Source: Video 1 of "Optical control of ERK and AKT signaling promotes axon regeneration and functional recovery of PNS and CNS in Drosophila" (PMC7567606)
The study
The authors use light-sensitive protein pairs to control Raf/MEK/ERK and AKT signalling, first in cultured mammalian cells and then in neurons of Drosophila larvae after laser injury.

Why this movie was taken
It is part of the basic test of the optoRaf tool in live cultured cells. A BHK21 (hamster) cell was co-transfected with two fusion proteins and recovered overnight. Left panel, green: CIBN-GFP-CaaX, where CaaX is a plasma-membrane anchor. Right panel, red: CRY2PHR-mCherry-Raf1, made without a membrane anchor of its own. CRY2 and CIBN are a blue-light-sensitive pair, so the blue light that excites GFP is also the stimulus. Blue and green light (200 ms exposures) were given every 2 s. There are two cycles, labelled in the frames, with about 30 min of darkness between them that is not shown. The printed clock appears to be min:s and to restart in each cycle; the last frame reads 00:18, Cycle 2. Scale bar 10 µm.

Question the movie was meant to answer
Where in the cell is the red Raf fusion during light stimulation, does its distribution change over time, and how do the two cycles compare?

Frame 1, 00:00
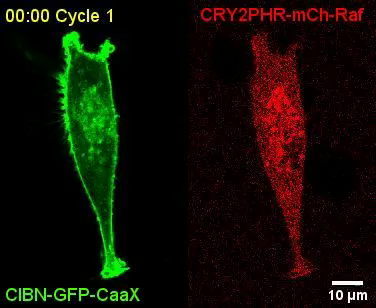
This fibroblast-like BHK21 cell carries a light-operated version of the step that switches Raf1 on. Normally Raf1 sits autoinhibited in the cytosol until Ras-GTP draws it to the plasma membrane, where it is activated and phosphorylates MEK, which then phosphorylates ERK. Here CIBN-GFP-CaaX supplies a membrane dock independent of Ras: its lipidated CaaX tail holds it in the bilayer. CRY2PHR-mCherry-Raf1 is the mobile partner. Blue light excites the CRY2 flavin and lets CRY2 bind CIBN, so the test is whether Raf1 moves to the membrane, how fast, and whether it can do so again after darkness.

At this first exposure the cell is essentially in its dark state. The CIBN anchor outlines the cell edge, including the fine spikes along one flank and the ruffled ends, with a weaker punctate pool inside that is probably Golgi and endosomal membrane carrying CaaX protein. Raf1 instead fills the cell body and its tapering process, and is no brighter at the edge than just inside it, as expected for an unbound cytosolic protein. Its brighter, patchy centre already shares much of its fine pattern with the internal CIBN, so it is not just thick cytoplasm; some Raf1 may sit on those membranes before light, or both proteins may be shut out of the same organelles. The missing rim argues against GFP signal leaking into the Raf1 image. The movie reports Raf1's location; it does not measure ERK activity.

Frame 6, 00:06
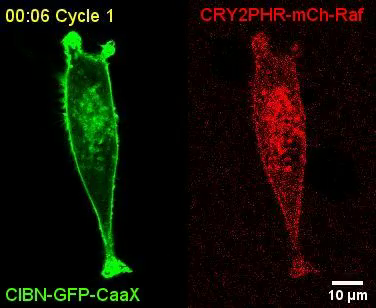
Light-activated CRY2 is now capturing Raf1 from the cytosol onto the CIBN dock. Raf1 at the edge overtakes the cytosol beside it by two seconds, and by four to six seconds it forms a faint, broken rim along both flanks and down the tapering process, matching the anchor's outline, while the cytosol just inside dims by about a quarter. Bleaching cannot explain this, because it would not build a rim and the central Raf1 stays as bright as before. The speed fits diffusion and capture: the cell is roughly 15 µm wide, so a soluble protein can reach the edge in seconds, with no need for motor transport or new synthesis. CIBN stays at the membrane throughout, so Raf1 is the partner that moves.

Recruitment is incomplete. At six seconds the edge is only about 1.4 times as bright as the neighbouring cytosol. The patchy central Raf1 persists and stands out more as the surrounding cytosol clears. It keeps the fine pattern it shared with internal CIBN at the first exposure, so some Raf1 is probably held on Golgi or endosomal membranes. How much of that holding is new and driven by light is not clear, and light-induced CRY2 clustering could contribute.

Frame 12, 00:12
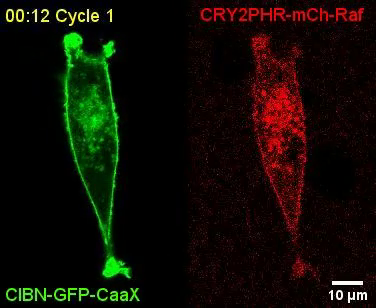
Raf1 recruitment is slowing towards a plateau. Raf1 at the plasma membrane is no brighter than at 00:06, but the cytosol beside it has dimmed further, so the rim is clearer, best seen along the lower flanks, where it is now about twice as bright as the cytosol. A little over half of the change in contrast came in the first six seconds. Raf1 still leaving the cytosol may be docking on upper and lower membrane outside this section. For this same fusion in other cells, release in the dark has a half-life of about 5 min (PMC3965503), so with flashes every 2 s little should be lost to dark reversion. The slowing therefore probably means that free CIBN or light-competent Raf1 is running short; which one cannot be told here.

The central Raf1 pool does not drain to the edge. Freely diffusing protein should have mixed with the depleted cytosol by now, and the pool still shares its fine pattern with internal CIBN, which favours Raf1 held on CIBN-bearing membranes, though CRY2 clusters on them remain possible. The flank spikes and the thin neck above the foot fade in the CIBN signal; because internal CIBN also blurs, a focus shift is likelier than Raf-driven retraction.

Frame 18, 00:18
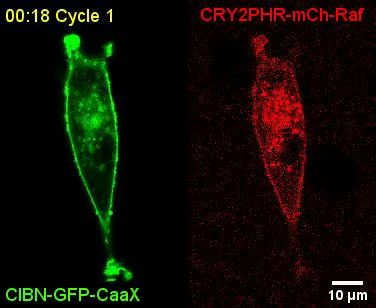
Raf1 remains docked at the plasma membrane with little further gain, which supports a near-plateau under repeated pulses. The rim is now easiest to follow along the tapering process, where Raf1 lines both edges around a dimmer interior. Raf1 also borders the broad end, above cytosol that has cleared, so capture works around most of the cell edge. The central Raf1 pool still does not empty. Its fine pattern partly matches internal CIBN, including the region of a persistent CIBN patch that stands out as its surroundings dim. This fits capture on Golgi or endosomal membranes, although the match is incomplete, so CRY2 clusters remain possible.

In the foot, Raf1 loses more than half its signal while CIBN falls much less. Bleaching is unlikely to be the cause, since the central Raf1 under the same light loses only a few per cent. The neck's CIBN halves over the same seconds, so the neck and foot are probably leaving the plane of focus. The membrane also remodels: the foot throws out a curled projection, and a small CIBN-bearing swelling grows on one edge of the tapering process, with a fainter one opposite. These could be ordinary ruffling or small blebs, and nothing here ties them to Raf signalling.

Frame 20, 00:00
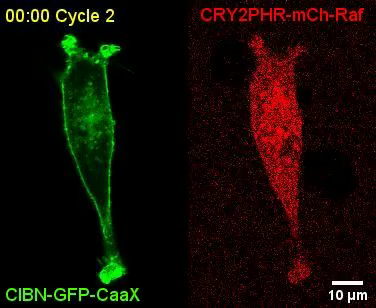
During the unseen dark period of about 30 min, Raf1 has come off the membrane and returned to the cytosol. Raf1 now fills the cell body and tapering process almost to their edges, with edge and inner cytosol equally bright, while CIBN still outlines the cell. The dock therefore remained and the CRY2-CIBN bond was lost. In other cells this same Raf1 fusion leaves the membrane with a half-life of about 5 min (PMC3965503), so this gap of about six half-lives should release nearly all of it. New synthesis could help refill the cytosol but would not by itself erase the rim.

The foot's Raf1 is visible again, and so is the CIBN of the neck beside it, which fits the two coming back into focus better than a local resupply of Raf1. The Raf1 image is brighter overall, including outside the cell, so absolute levels should not be compared with cycle 1. The centre is still brighter but stands out less from the refilled cytosol, and its fine pattern follows internal CIBN less closely than at the end of cycle 1. Some centrally held Raf1 has therefore probably dispersed, and the remainder may be thick cytoplasm or stable membrane association. The ruffled ends have remodelled, showing continued membrane activity. The cell is reset for a second test of recruitment.

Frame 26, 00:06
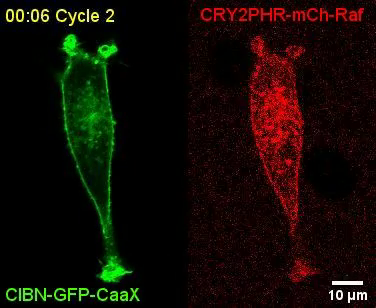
Raf1 is being captured on the CIBN dock a second time, so its return to the cytosol in the dark left both partners able to bind again. A faint Raf1 edge begins within about two seconds. By four to six seconds it lines both flanks and the tapering process while the cytosol between them dims, and at six seconds the edge stands out over the cytosol by about the same factor as in cycle 1, close to 1.4. CIBN keeps its outline, so Raf1 is again the partner that relocates. This similar pace suggests that CRY2 had largely reset to its dark state and that enough free CIBN was available.

Raf1 also picks out the rounded ruffle at the broad end, matching the CIBN-rich membrane there. The central Raf1 pool persists and becomes patchier as the surrounding cytosol clears, and its fine pattern comes to follow internal CIBN more closely than at the start of this cycle. That gain within seconds of light favours capture on internal CIBN-bearing membranes, on top of a component already there in the dark. CRY2 clustering on those membranes could add to it.

The foot flattens and extends a point in both signals, probably ordinary ruffling, since it was already remodelling in cycle 1.

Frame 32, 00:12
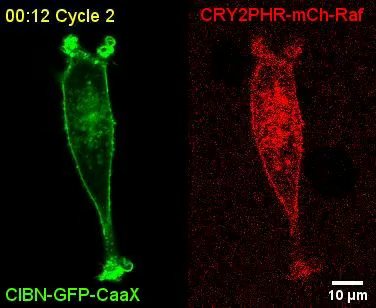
Raf1 is approaching a plateau on the membrane again, on a schedule close to that of cycle 1. The rim along both flanks persists, clearest along the lower flanks and the tapering process, where it is about twice as bright as the cytosol. By about eight seconds Raf1 also borders the broad end as the cytosol just beneath it clears. Capture therefore works around most of the cell edge, and any gain now is small. The central Raf1 pool again fails to drain and keeps its closer match to internal CIBN, repeating the cycle 1 pattern; internal docking is the better-supported reading, with CRY2 clustering still possible.

In the foot, Raf1 dips at about eight seconds and is back to its earlier level by now. The neck's CIBN dips and recovers with it, so this was probably a brief focus change. The foot has kept its Raf1 under the same pulses, unlike in cycle 1, which argues that light alone does not bleach or empty it.

The foot's CIBN-bearing point curls into a hollow loop, and a second ring forms on a broad-end ruffle. These are probably curling ruffles or small blebs; Raf1 dependence is untested here.

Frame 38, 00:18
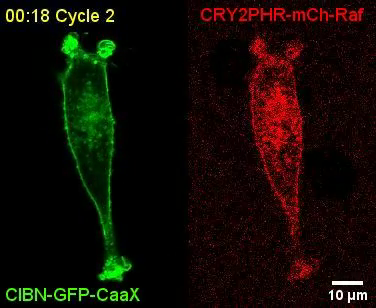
Raf1 is holding at its second plateau: the rim along both flanks and the tapering process persists over these six seconds with little further gain, as expected if free CIBN or light-competent Raf1 is nearly used up while release stays slow. Cycle 2 therefore ends much as cycle 1 did, with Raf1 at the cell edge, a dimmer cytosol beneath it and an undrained central pool. Along the lower flanks and process the rim is again about twice as bright as the cytosol; beside the central pool the contrast is weaker than in cycle 1. One dark period thus restored a reusable switch, with no obvious loss of partner function. The central pool only shifts in texture from exposure to exposure and still partly matches internal CIBN, which favours internal docking without excluding CRY2 clustering.

Raf1 in the foot fluctuates without a lasting fall. The foot's CIBN-bearing loop folds down into a smaller hook. On the broad-end ruffle the upper ring swells into a dome, from about 3 to 5-6 µm across, while the lower ring stays beside it, which fits a growing bleb or a short-lived ruffle.

The movie establishes reversible, repeatable Raf1 relocation. In other cells light on this pair of fusions raised phospho-ERK (PMC4833326); whether it does so in this cell needs a separate readout.

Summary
Blue light makes CRY2 bind CIBN, so Raf1 fused to CRY2 is carried to wherever the lipid-anchored CIBN sits, bypassing the Ras-GTP that normally recruits it. In cycle 1 at 00:00, Raf1 fills the cytosol while CIBN outlines the cell. Raf1 at the edge overtakes the neighbouring cytosol by 00:02 and forms a visible, faint rim along both flanks and the tapering process by 00:04-00:06, a pace that diffusion and capture can explain. From about 00:12 to 00:18 the rim changes little, probably because free CIBN or light-competent Raf1 is running short while release is slow. After about 30 min of unseen darkness, Raf1 again fills the cytosol at cycle 2 00:00, consistent with the dark half-life of about 5 min measured for this fusion in other cells (PMC3965503). Light rebuilds the rim by 00:04-00:06, and it holds to 00:18. CIBN keeps the cell outline throughout, so Raf1 is the partner that relocates. A central Raf1 pool never drains in either cycle.

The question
Raf1 starts in the cytosol and moves partly to the plasma membrane, beginning within 2 s of light and about half complete by 3-5 s; a bright central pool remains. The two cycles match in direction and approximate pace: the edge-to-cytosol brightness ratio goes from 0.93 to about 1.4 in the first 6 s of both, and ends near 1.65 in cycle 1 and 1.5 in cycle 2. Compare 00:00 with 00:12 in cycle 1, and 00:00 with 00:06 and 00:18 in cycle 2. The diffuse Raf1 at cycle 2 00:00 shows that recruitment reversed during the gap. The movie answers clearly where Raf1 goes and that it goes there twice. It does not show how fast Raf1 leaves, because the dark period is unseen. How equal the cycles are is answered only roughly, because focus drifts in cycle 1 and overall Raf1 brightness differs between cycles. It shows one cell, has no CIBN-free control and does not report ERK activity.

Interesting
1. The central Raf1 pool persists and stands out as the cytosol clears in both cycles. Its fine pattern partly matches internal CIBN from the first exposure, loosens after darkness and tightens again within 6 s of light in cycle 2. This favours Raf1 docked on internal CIBN-bearing membranes, over a component present in the dark; CRY2 clusters and shared exclusion from organelles remain possible. Confidence is high for the pattern, moderate for the cause. Golgi and endosome markers, omission of CIBN and a CRY2 mutant that clusters poorly would separate these.

2. The foot's Raf1 falls to about a third during cycle 1, is back after darkness and then holds through cycle 2. Central Raf1 loses under a tenth under the same light, so bleaching is an unlikely cause, and the neck's CIBN fades and returns with it, so the foot and neck probably left and re-entered focus. Confidence is moderate. Z-stacks would test this.

3. The flank spikes fade during cycle 1 and remain largely absent in cycle 2, while the end ruffles keep remodelling and one swells into a dome late in cycle 2. A focus shift and ordinary protrusion turnover are likelier than a Raf1 effect; confidence in any link is low. Volume imaging with unlit cells, kinase-dead Raf1 and MEK inhibition would test it.

